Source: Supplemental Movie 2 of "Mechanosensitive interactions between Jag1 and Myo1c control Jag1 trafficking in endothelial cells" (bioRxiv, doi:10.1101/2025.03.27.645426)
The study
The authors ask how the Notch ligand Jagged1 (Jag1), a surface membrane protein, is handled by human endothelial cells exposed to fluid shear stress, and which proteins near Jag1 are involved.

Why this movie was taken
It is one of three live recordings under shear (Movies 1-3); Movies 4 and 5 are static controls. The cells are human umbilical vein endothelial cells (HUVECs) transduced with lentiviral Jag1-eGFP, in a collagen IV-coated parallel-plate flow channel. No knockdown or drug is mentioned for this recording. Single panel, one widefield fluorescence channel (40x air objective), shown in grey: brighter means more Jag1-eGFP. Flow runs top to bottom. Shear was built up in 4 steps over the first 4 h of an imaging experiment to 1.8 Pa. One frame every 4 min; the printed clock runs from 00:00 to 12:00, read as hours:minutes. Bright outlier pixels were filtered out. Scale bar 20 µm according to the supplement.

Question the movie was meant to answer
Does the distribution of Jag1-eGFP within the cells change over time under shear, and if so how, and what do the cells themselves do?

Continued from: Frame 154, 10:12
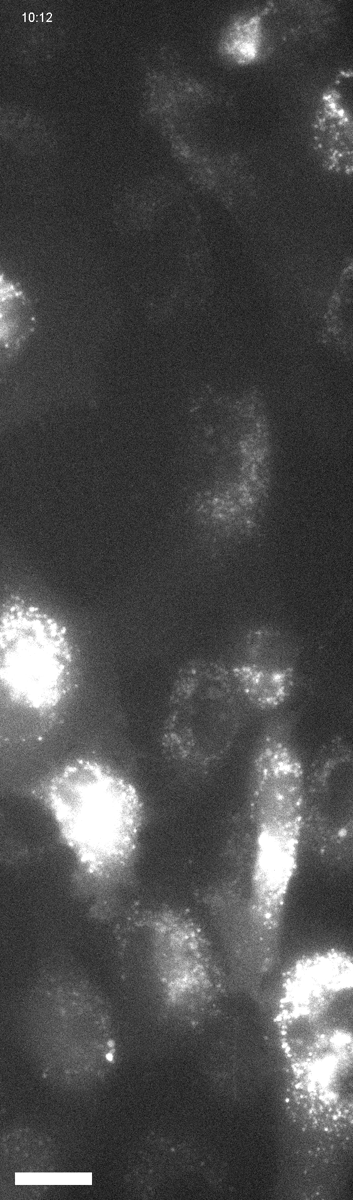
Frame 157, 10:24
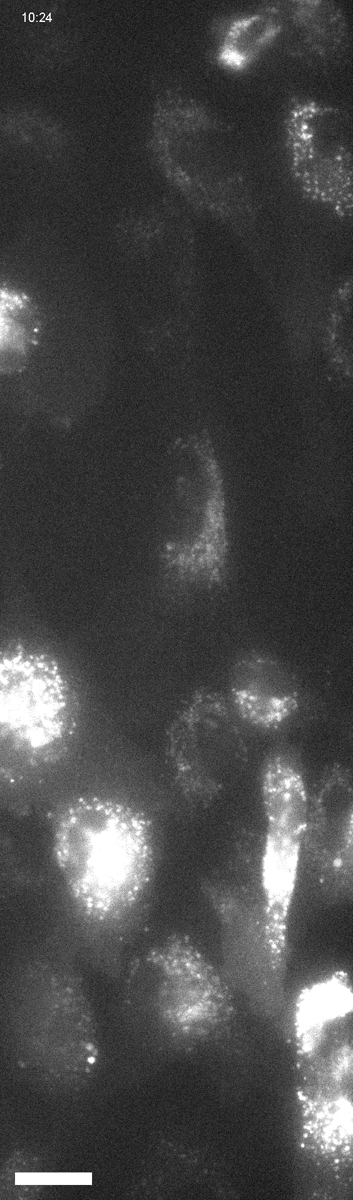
The compact cell continues to re-spread. Its lateral spike is gone by 10:16, vesicles form a clear ring around an emerging nucleus on the upstream-lateral side, and the saturated Jag1 mass stays downstream as the body moves about 9 µm with the flow. Flattening probably separates pools that were stacked in the light path. Its front process becomes a dim haze near the cell ahead, with no Jag1 gathering there.

The uppermost visible cell opens in the same way: its blob becomes a loop around a dark, probably nuclear, zone, with Jag1 densest at the downstream end. The fainter upper cell moves about 12 µm downstream and sideways, narrowing as its crescent sharpens along one flank and downstream.

The neighbour behind the strongest expresser slows, but more vesicles enter its stalk. The small cell keeps its downstream band, and the strongest expresser stays bipolar while shifting sideways, opposite to the lower cell's intense spots, so drift cannot explain both. A cell entering upstream carries its brightest vesicles upstream and laterally. Downstream bias is thus common but still not universal.

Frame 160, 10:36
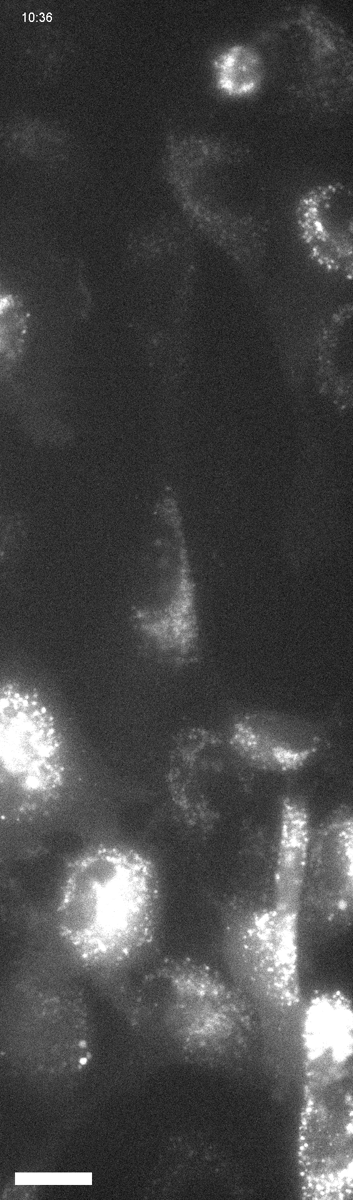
The neighbour behind the strongest expresser shifts its Jag1 vesicles into its front, beyond what its migration explains. From 10:28 they spread into the hazy lamella at the stalk's flank; by 10:36 they fill a broad foot while the saturated band dissolves, leaving a dim, probably nuclear, zone behind. The bulk shifts over 20 µm downstream, about twice the rear's advance, fitting microtubule transport or forward cytoplasmic flow; the lamella led and vesicles followed.

The fainter upper cell advances its front about 18 µm, its rear less, with Jag1 densest ahead of the nucleus behind a tapering tail. The small cell stretches across the flow but keeps its downstream band.

Polarity elsewhere is less stable. The uppermost bright cell's loop rounds up, losing its downstream concentration; contraction, detachment or early mitosis are possible. The compact cell now holds its Jag1 mass to one side of its nucleus, and the strongest expresser stays bipolar. The lower cell's intense spots do not move downstream, so drift explains none of this.

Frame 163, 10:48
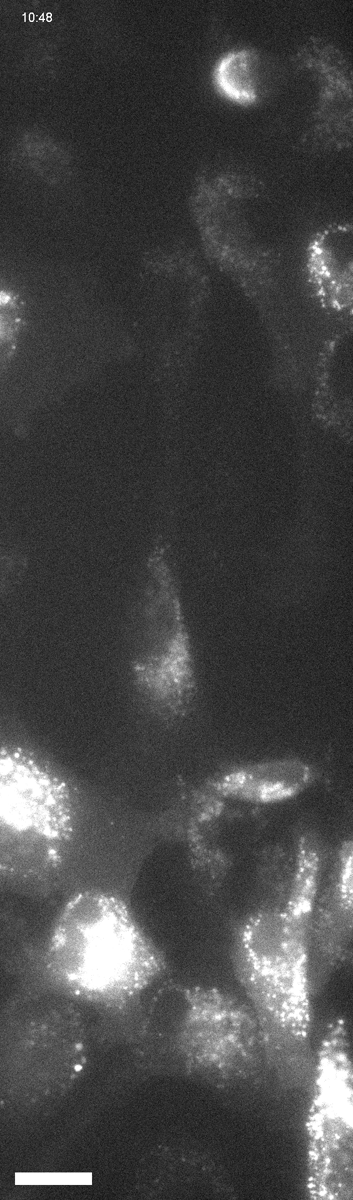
The neighbour behind the strongest expresser draws its body, probably including its nucleus, into the foot it had filled with Jag1. The vesicle-poor zone left in the stalk slides downstream from 10:36 to 10:44 and rounds up in the foot as a dim oval by 10:48, while the upstream stalk thins into a tail and the tip advances about 8 µm. The nucleus thus appears to follow its vesicles, squeezing through the narrow stalk, although overlapping cells remain possible. Vesicles now flank this oval and extend downstream.

The strongest expresser tapers its rear, but its front is increasingly out of view, so bipolarity can no longer be judged.

The uppermost bright cell stays round while its Jag1 collapses into a smooth lateral crescent by 10:44. Such capping fits an eccentric nucleus in a rounded or detaching cell; no division is visible.

The compact cell moves about 10 µm and pulls into a downstream-lateral point. The bright cell behind it advances similarly, a small vesicle clump separating ahead into its lamella. The small cell narrows and its downstream band becomes less distinct, whereas the fainter upper cell keeps its downstream bias. The lower cell's spots barely move.

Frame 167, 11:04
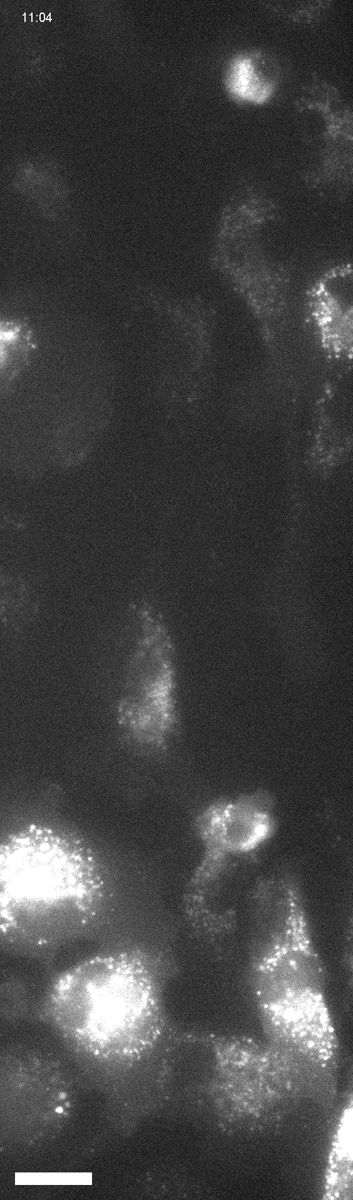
The bright cell behind the compact one moves fastest, roughly 20 µm with the flow. Its densest Jag1 sharpens upstream of a dim oval, probably the nucleus, while vesicles flank and rim that oval. The clump I described as separating into its lamella was therefore probably perinuclear. The compact cell moves about 15 µm, withdrawing its point and keeping its main mass downstream-lateral of its nucleus. These adjacent cells thus migrate the same way with opposed Jag1 polarity, without visible gathering as they close in.

The neighbour behind the strongest expresser shortens its tail and packs vesicles downstream of the emerging oval, restoring its bias. The fainter upper cell also draws in its tail faster than its front advances.

The small cell retracts laterally into a lobed, compact ring, consistent with contraction or blebbing. The uppermost round cell's crescent broadens, so that cap was transient; it barely moves, whereas the lower cell's intense spots now travel about 11 µm downstream, excluding uniform drift.

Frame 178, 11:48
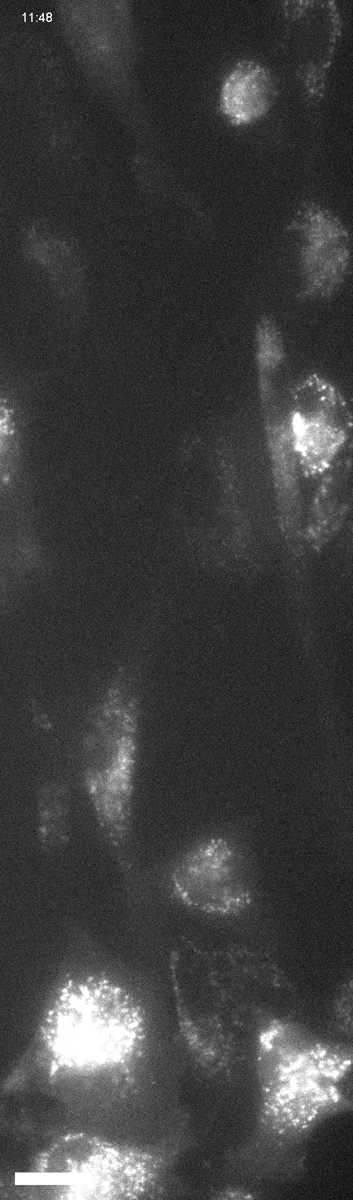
The ring-bearing cell beside a slender neighbour gathers its Jag1. It moves about 30 µm with the flow, with vesicles ringing its nucleus but most of its Jag1 already downstream of it by 11:16. From about 11:20 a bright patch grows on the flank facing that neighbour and is compact by 11:40, leaving a thin arc upstream. Dynein-driven clustering at a centrosome or Golgi is likely; contact-directed recruitment is possible, though overlap could mimic it. The slender neighbour narrows along the flow axis, as does the fainter upper cell, whose downstream bias weakens as vesicles spread along its length.

The small cell rounds up until about 11:32, then flattens undivided, with vesicles again along its downstream rim. The uppermost cell remains round and undivided. The neighbour behind the strongest expresser contracts, then re-spreads with angular corners, dispersing its downstream cluster.

The bright cell and the compact one travel roughly 40 µm. The compact cell keeps its downstream-lateral mass; the bright cell's upstream bias fades after 11:32 as its vesicles form a rounder mass. Elongation thus appears in some cells without one shared Jag1 polarity.

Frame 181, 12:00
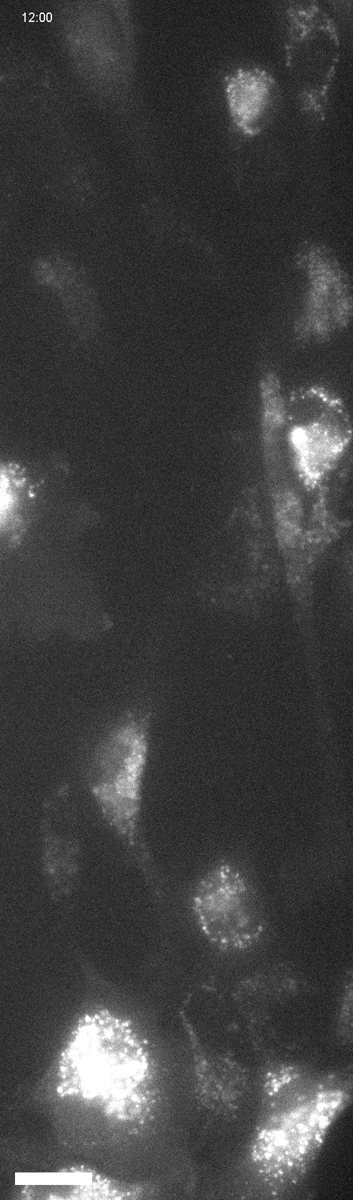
Some migrating cells end the recording with perinuclear Jag1 biased downstream. The ring-bearing cell almost stops while its slender neighbour's rear slides about 15 µm past; its bright patch stays beside the nucleus, favouring a centrosome- or Golgi-associated cluster over contact recruitment. Its main vesicle mass lies downstream, with a thin arc upstream.

The bright cell travels about 10 µm with the flow. A vesicle-poor gap opens on its upstream-lateral side, but at under 10 µm it is smaller than the nuclei seen elsewhere, so it may be only part of the nucleus and the bias of its round mass stays uncertain; by 12:00 vesicles spill toward the lamella. The fainter upper cell draws in its rear without advancing its front, and its Jag1 thickens downstream-laterally of a dim oval. Rear contraction could produce this without directed transport.

A cell entering laterally advances about 17 µm behind a broad, vesicle-poor lamella. The small cell keeps a vesicle ring, and the uppermost cell remains compact and undivided.

Jag1 thus stays largely perinuclear and dynamic, with a common but not universal downstream bias; this recording alone cannot attribute it to flow.

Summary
Jag1 is made in the ER, exported through the Golgi, and then cycles between the surface and endosomes. At 00:00 these endothelial cells hold most resolvable Jag1-eGFP in vesicles around the nucleus, already denser on one side in the strongest expresser. That cell compacts them into a patch on the downstream-lateral flank by 01:16, turns downstream around 02:00 with the patch still distinct, and disperses it by 02:48. It then migrates persistently with the flow. Its vesicles trail in the tail at 04:36, form an upstream crescent by 07:12 and lie at both nuclear poles by 09:20.

Neighbours show little net direction at first. Over the first 3 h vesicle-rich regions drift only about 3 µm/h downstream, then 15–23 µm/h, though some cells pause, crawl sideways or reverse (08:44). From 09:04 more cells carry dense clusters downstream of the nucleus. Individual biases form and dissolve within tens of minutes to hours. Centrosome or Golgi position, nuclear displacement and cell-shape change probably all contribute. Tip brightening is transient. Some cells narrow along the flow; others round and re-spread, without visible division.

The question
The movie answers this partly. Jag1-eGFP does redistribute: from a downstream-lateral patch (01:16), through an upstream crescent (07:12) in the same cell, to downstream clusters in several cells (10:24) and some at 12:00. I saw no lasting edge or junctional pool, and rings, lateral clusters and the bipolar cell persist. Other work reports Jag1 polarised with the flow in HUVECs after 24 h at about 1 Pa [PMC13440619]; the bias here is perinuclear and unstable.

The cells migrate mainly with the flow (72% of tracked regions), as in Movie 3 (68%). Static Movie 4 has no overall net direction (41% and 45% each way), despite an early one-way phase, so lasting downstream migration fits a flow response. A static cell in Movie 5 also keeps a one-sided perinuclear cluster, so one-sidedness alone does not require flow. Many late cells were not in view at the start, so within-cell change mixes with turnover of the field. Widefield imaging cannot separate surface from internal Jag1.

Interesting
1. The strongest expresser's total Jag1-eGFP signal rises about 1.4- to 1.6-fold between 00:44 and 07:52 while its footprint stays similar. Stacking vesicles should not raise total widefield light, so Jag1 probably accumulates through expression or slower degradation; less eGFP quenching in acidic organelles is an alternative. I am confident of the rise, not its cause. Confocal volume totals, a co-expressed volume marker and lysosomal inhibition would separate these.

2. Adjacent cells migrate the same way with apparently opposed Jag1 clusters (11:04), and one cell keeps an upstream cluster while reversing (08:44). Jag1 may follow the centrosome or Golgi more than migration direction; in confluent HUVECs under flow those organelles lie upstream of the nucleus, but along the flow at the upstream side of a wound [PMC3798183]. I am fairly confident of the mismatch, though nuclei are inferred from dim zones. Live Golgi, centrosome and nuclear markers, with flow reversal, would test it.

3. Vesicles fill a front that had already protruded (10:36), and the nucleus seems to follow through a narrow stalk (10:48). This may be microtubule transport or cytoplasmic flow. My confidence is moderate, because cells may overlap. Faster confocal tracking, a nuclear marker, and microtubule or myosin perturbation would distinguish these.

